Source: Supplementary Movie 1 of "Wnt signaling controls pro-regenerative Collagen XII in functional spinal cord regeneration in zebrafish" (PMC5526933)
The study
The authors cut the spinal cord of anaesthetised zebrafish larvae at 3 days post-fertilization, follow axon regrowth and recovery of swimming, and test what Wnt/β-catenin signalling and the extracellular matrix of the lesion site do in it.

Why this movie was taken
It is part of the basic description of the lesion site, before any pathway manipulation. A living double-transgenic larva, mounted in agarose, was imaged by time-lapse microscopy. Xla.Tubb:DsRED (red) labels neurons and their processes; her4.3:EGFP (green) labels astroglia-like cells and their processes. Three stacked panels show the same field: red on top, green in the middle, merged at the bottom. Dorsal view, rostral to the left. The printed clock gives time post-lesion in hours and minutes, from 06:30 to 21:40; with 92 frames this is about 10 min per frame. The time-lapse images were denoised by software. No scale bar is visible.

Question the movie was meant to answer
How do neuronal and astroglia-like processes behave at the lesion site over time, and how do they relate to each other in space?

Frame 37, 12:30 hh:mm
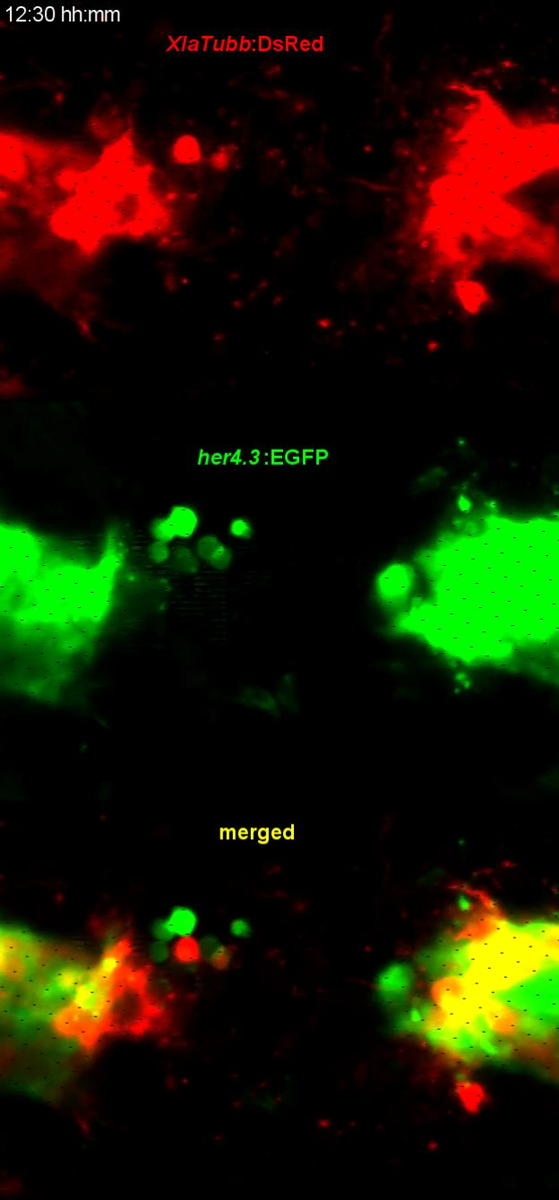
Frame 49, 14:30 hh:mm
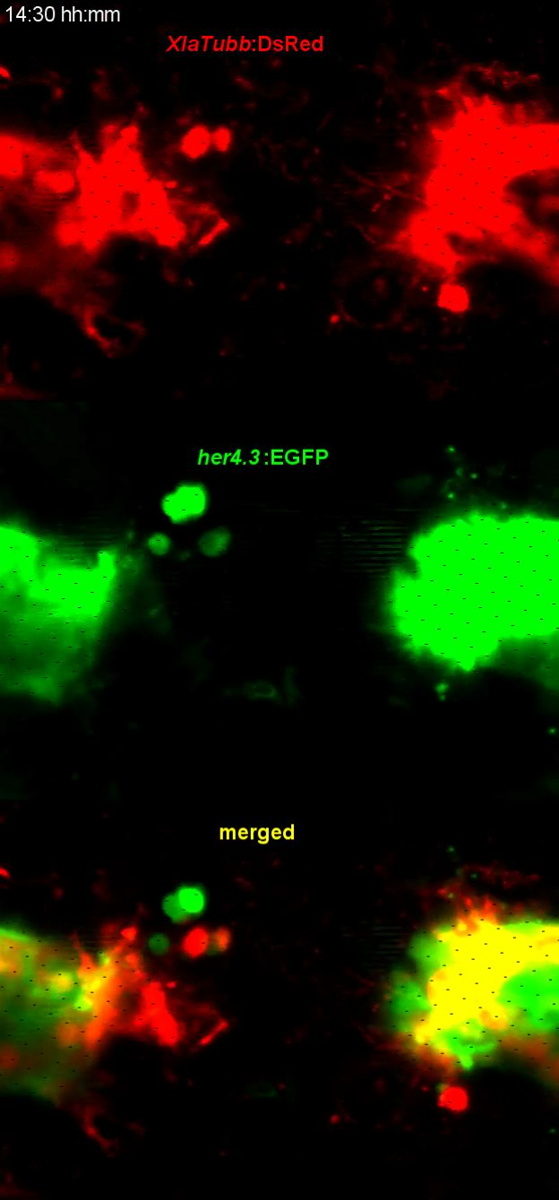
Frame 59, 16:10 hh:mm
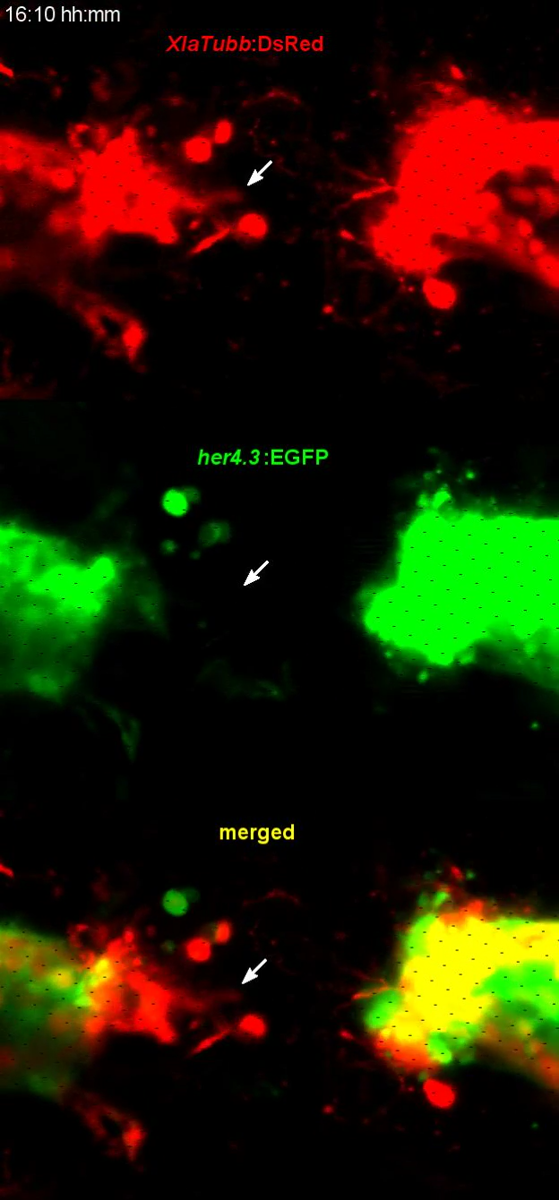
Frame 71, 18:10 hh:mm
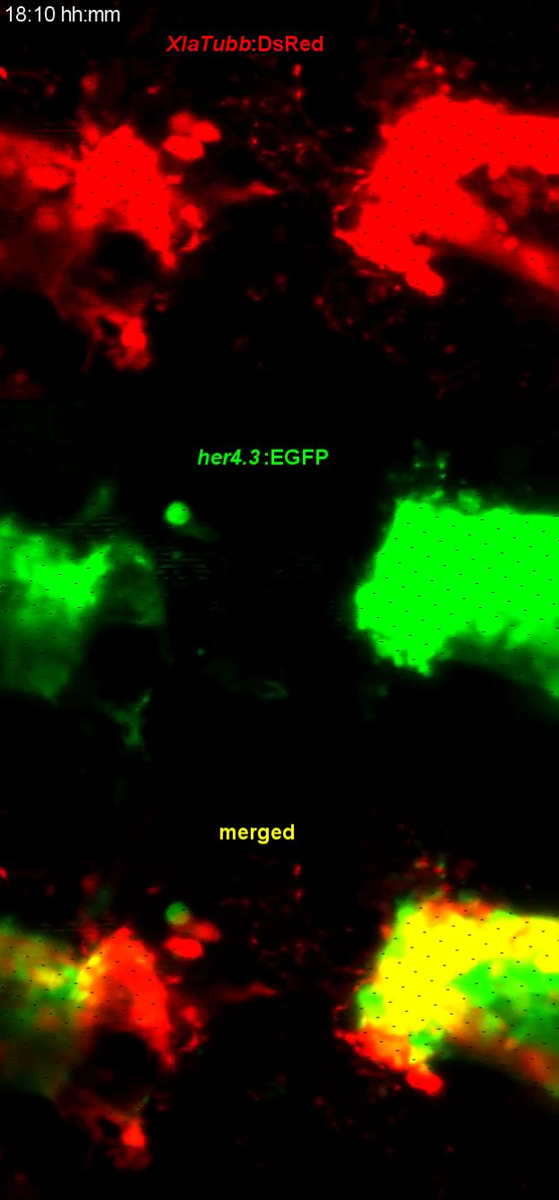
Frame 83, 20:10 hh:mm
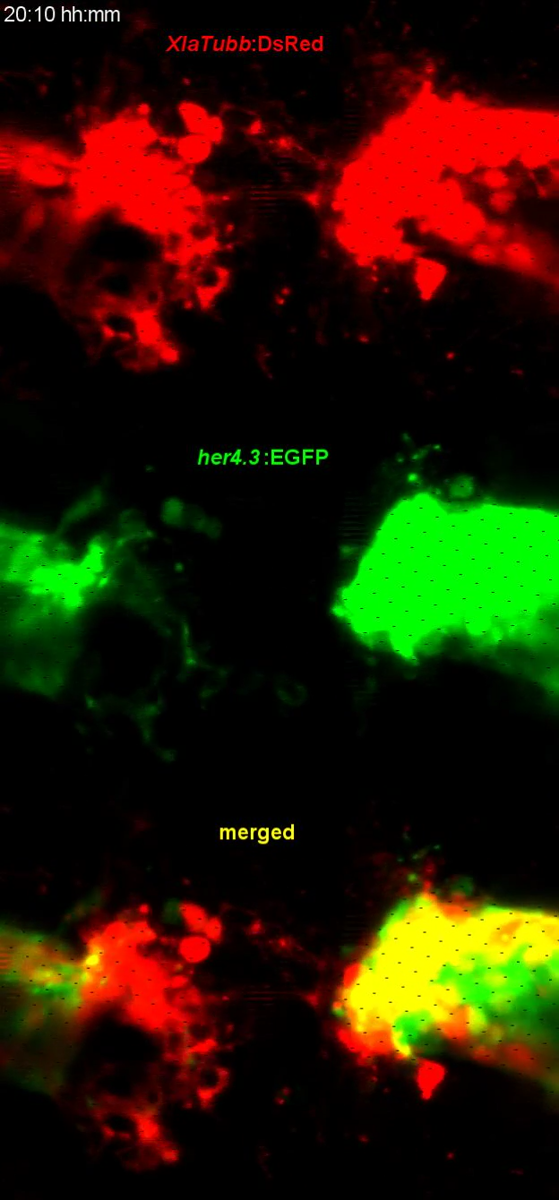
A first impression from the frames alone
A rounded, weakly EGFP-positive cell appears to gain neuronal DsRED over about 2.5 hours and stays double-labelled. Seen: near 11:10-11:40 a dim body lies next to the bright free DsRED cell. Its DsRED rises until, by about 14:10, it is nearly as bright as its neighbour. A dim EGFP profile lies at nearly the same place, and the body looks mixed in the merged panel from about 12:00 to 16:00, while the neighbour stays DsRED-only. Later the two DsRED cells lie together, with faint EGFP still near them. Established: her4.3 marks ependymo-radial glia, which can produce neurons in zebrafish, and EGFP outlasts its promoter. Inference: this could be a displaced progenitor turning neuronal outside the stump. It could also be a phagocyte or glial cell loading DsRED debris, or a DsRED cell drifting into focus over an EGFP cell. The notes treat these bodies mainly as displaced or dying cells.

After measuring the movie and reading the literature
Loose green cell turns red beside cut cord
Next to the cut end of one young zebrafish's spinal cord, one of seven detached round bodies carrying the glial green label slowly filled with the red neuronal label over about six hours while its green faded, but the movie cannot tell a new neuron from a scavenger cell or a corpse being digested.

The tests that would decide this, a z-stack and markers for macrophages, neurons and death, are not available in the movie. What follows is one body in one larva.

After the cord is cut, loose round bodies lie beyond the rostral stump. At frame 30 I count seven with the glial EGFP reporter, beside one strongly red cell. One of the seven clearly fills with neuronal DsRED. Its merged-panel red climbs from 42 at 09:20 to 245 at 15:20, and its integrated red rises more than fivefold, while its size stays steady after frame 28. Its EGFP falls from about 120 to 21. So this is an exchange of labels over about six hours, not a 2.5-hour gain with stable double labelling; the red panel simply clips early. EGFP is confined to the red outline on its free side in 14 of 14 frames tested, and the outlines agree by eye. Pixel correlation is often poor because a second EGFP body overlaps, and depth is unknown.

A neighbouring saturated EGFP body stays nearly free of red to frame 54, so bleed-through is not the cause. Stump tissue shows no comparable gain, and the stage does not jump. A second body, the inner one, probably reddens at frames 65-76, but overlap weakens this case. Against a simple story, at least two of seven neighbours lose EGFP and vanish without filling with red. EGFP loss here is therefore not a sign of differentiation, and the cluster includes bodies being lost or cleared.

Two causes remain nearly level. A newborn neuron with inherited EGFP and late-maturing DsRED would look like this; inherited her4.1 reporter marks newborn neurons in adult brain (PMC6983714). The body, however, stays round and grows no visible process. A scavenger cell or an engulfed corpse would also fit: macrophages eat DsRED-labelled material at this lesion (PMC6220182), EGFP dims in acid while DsRED persists (established knowledge), and nearby red specks dwindle up to frame 36. The diffuse fill and the continued rise with little visible debris argue mildly against it. Two cells stacked in depth are less likely but open.

The paper does not mention these bodies. Fig. 1a, apparently from this animal, shows the red pair at 14 h 20 min and a third by 18 h without comment; Supplementary Fig. 1 has no green label. Movie 2 cannot test it.

Seen: red rises and green falls in one body of seven, probably red rises in a second. Untested: identity, survival and cause. What is new is only the live time course; I score it as a modest case of a known kind.

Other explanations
1. Phagocyte loading or an engulfed double-labelled corpse (about 38%, nearly level). For: macrophages ingest Xla.Tubb:DsRED material at this lesion (PMC6220182); EGFP is more acid-sensitive than DsRED (established knowledge), so acidification gives EGFP down with DsRED kept; red puncta fall from 5-9 (f22-28) to 0-6 (f30-36) and annulus red from about 40 to 14 while body red goes from 13 to 32; 2 of 7 neighbours vanish; an EGFP spot lies on the red neighbour. Against: diffuse fill, continued rise with little visible debris, no independent migration; spinal microglia stayed spherical for about 86 min in PMC4553390. The debris annulus moves with the cell, so it is weak evidence either way.
2. Two cells at different depths (about 15%). For: EGFP bodies overlap, overlap is additive, and correlation at zero offset is often low. Against: red and one EGFP outline agree as the cluster moves, with opposite trends and rising integral. Depth untested.
3. Compaction, focus, gain, bleed-through or stage jump alone (about 7%). Compaction can explain f18-23 (flat integral); the later rise is not matched by controls. Bleaching or general EGFP loss may explain part of the green fall, because two neighbours also lose EGFP.

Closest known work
All opened as keyword passages.
Nearest: PMC6983714, her4.1:mCherry inherited by newborn neurons that switch on elavl3:GFP. Same: progenitor reporter fading as neuronal reporter comes on. Differs: adult forebrain, sorted cells, no injury, no single-cell time-lapse.
PMC6220182: same lesion and Xla.Tubb:DsRED with mpeg1:GFP; macrophages ingest and remove neuronal material. Differs: no her4.3 label.
PMC4986163: new larval motor neurons keep olig2:DsRed after lesion, increased at 2 days but not 1 day; microglia held red debris after ablation. Differs: other lineage, fixed times.
PMC4553390: round microglia engulf laser-killed spinal neurons. Differs: single neurons, hours.
PMC13309017: her4.1:EGFP proliferation and debris uptake after larval lesion; no such transition in the passages read.
Left as new: only the live time course of label exchange in one loose body. No exact match in 9 searches.

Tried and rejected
Rejected as sole cause of the red rise: bleed-through (upper EGFP body), global red gain (neuropil), stage jump, compaction after f28. Not rejected: general EGFP loss as part of the green fall; my first draft said neighbours do not fade, which was wrong. Debris supply: fits to f36, weak. Zero-offset correlation: spoiled by the inner body; replaced by outlines and an inside/outside EGFP test. Neighbour table in a check mis-centred from f32, redone in a check. Movie 2: no usable case. A check failed (missing module).

